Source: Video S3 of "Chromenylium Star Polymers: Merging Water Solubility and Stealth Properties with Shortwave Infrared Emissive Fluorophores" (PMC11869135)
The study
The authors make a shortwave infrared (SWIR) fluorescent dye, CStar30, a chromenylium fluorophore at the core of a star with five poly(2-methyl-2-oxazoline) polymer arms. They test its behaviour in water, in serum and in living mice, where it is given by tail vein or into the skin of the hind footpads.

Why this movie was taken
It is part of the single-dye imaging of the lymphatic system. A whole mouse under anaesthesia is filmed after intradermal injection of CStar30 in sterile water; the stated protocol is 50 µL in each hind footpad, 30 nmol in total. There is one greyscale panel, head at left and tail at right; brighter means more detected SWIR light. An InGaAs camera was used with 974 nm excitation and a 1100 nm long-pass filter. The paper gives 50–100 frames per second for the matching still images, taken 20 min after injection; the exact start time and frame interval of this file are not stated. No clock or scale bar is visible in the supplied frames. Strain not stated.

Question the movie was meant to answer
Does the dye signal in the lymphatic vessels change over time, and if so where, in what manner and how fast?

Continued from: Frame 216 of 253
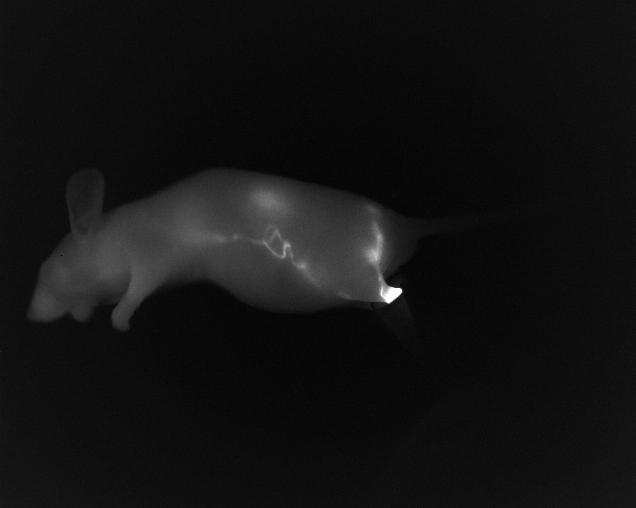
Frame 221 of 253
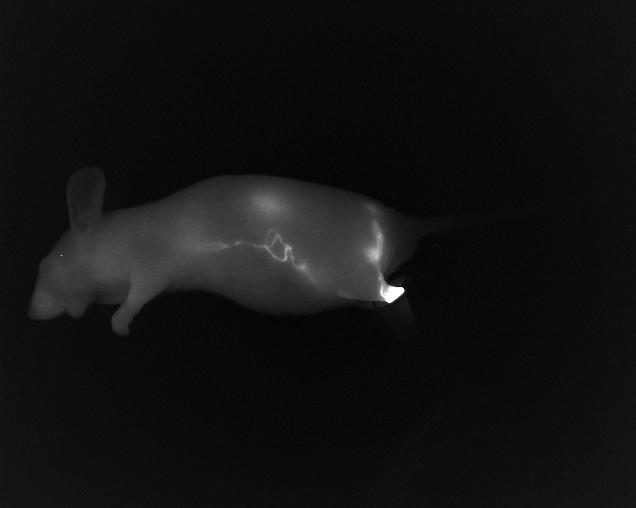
The mouse completes the active part of its fifth breath and recoils most of the way to rest. The back peaks within one or two frames and then sinks, fastest at first and slowing by the end, while the head dips and rotates back up. Inspiratory and trunk muscles are probably releasing together again, leaving chest and trunk elasticity to return the body.

The flank collector keeps its dye pattern through the whole movement. The groin-side bead and the limb joining it to the bend look distinct as the trunk slows, but the bead has stood out during earlier breaths too, so this does not show that the slow loss of the last pause has reversed. Neither inspiration nor recoil empties the segment at once, and the partly loaded stretch in front of the loop is not carried forward by the chest movement. The axillary path blurs during the descent and its two strands become visible again as the chest slows.

The distal limb exposes more bright skin early in the recoil, while the presumed popliteal focus is unchanged, so this is leg movement.

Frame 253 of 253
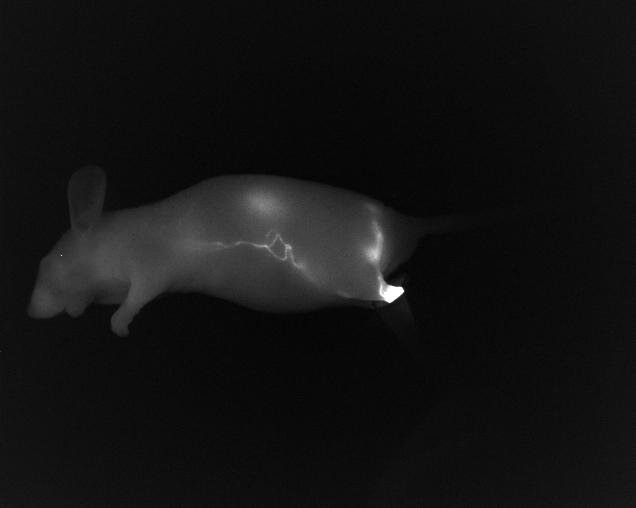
The flank collector sends a second load of dye forward, again while the trunk is still. The mouse finishes its recoil within about five frames. The bead on the groin side of the bend then fades into a smooth tract and the ventral arm of the loop dims, while the vessel just in front of the loop brightens strongly, nearly as bright as when the first packet stood there. Loss behind and gain ahead show transport toward the axilla; lymphatic muscle acting with valves is the probable cause, though neither is seen directly.

The bead began to drain around the end of the first and again of the fourth breath, roughly 150 frames apart, and the two packets stand in front of the loop about 165 or more frames apart, a little over three breaths. Dye therefore leaves this segment once for about every three breaths, and the first packet moved on during pauses, so breathing does not drive each step, although it could trigger a stroke that is ready. Two cycles cannot settle that. No sixth breath begins, and the distal limb's fine lines separate as the leg settles.

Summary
The mouse drains hind-limb skin through superficial lymphatics, with CStar30 marking the lymph. From frame 1, dye fills a limb tract, a presumed popliteal node and a flank collector running from groin toward axilla. Between about frames 26 and 75, the groin-side bead and then the ventral arm of the loop lose dye while the vessel in front of the loop gains it. That packet peaks just in front of the loop at about frame 82 and travels toward the axilla, reaching the place where the path divides into two strands by about 160–180. Behind it the bead refills, mostly from about 120 to 170, and drains again from about 175. A second packet stands in front of the loop by 253. Lymphatic muscle and valves probably produce this cycle; neither is seen directly.

Five breaths start near frames 20, 73, 120, 168 and 214, and explain the brief blurring of the axillary path. The bright distal skin enlarges in steps only at breaths, so the leg is probably slipping out of its cover. The limb tract just beyond the popliteal focus dims until about frame 60 and then brightens smoothly, and the focus itself rises by roughly a tenth.

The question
Yes: the dye signal changes over time in the flank collector, as discrete packets moving from groin toward axilla rather than as uniform flow. The first packet covers roughly an eighth of the nose-to-rump length in about 100 frames, or two breaths, and keeps moving through the pauses. The next follows about 150–170 frames later. Only one full cycle and the start of a second are recorded. Without a frame interval no firm rate can be given. At 50–100 frames per second the strokes would come about 17–40 times per minute, against about 9 per minute reported in normal mice (PMC3979858), so either this collector pumps fast or the file does not keep every frame.

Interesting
Emptying may be loosely linked to breathing. The bead starts to drain around the end of the first and fourth breaths, but refills across the second and third, and the packet does not jump with the chest. Breathing could trigger an independent pacemaker once the segment is full; confidence is low. Record longer with timestamps and a respiration trace, and compare packet spacing before and after a nitric oxide donor on the skin. In mice that lowered contraction frequency but raised amplitude, leaving the overall pumping score unchanged (PMC4785392), so both should be measured.

After the packet passes, two bright spots remain with a faint gap between them, and two strands beyond them brighten. The spots are probably valve sinuses and the strands parallel collectors; confidence is moderate to low. Repeat in a mouse with fluorescent lymphatic endothelium, where valves stand out, and see whether the spots coincide with them.

The hazy dorsal patch persists throughout. If it is kidney, some dye has probably reached the blood and is being filtered or retained there; the paper describes kidney signal soon after tail-vein injection, but a deep node remains possible. Confidence is moderate. Image excised kidneys and nodes, and measure dye in blood and urine over time.

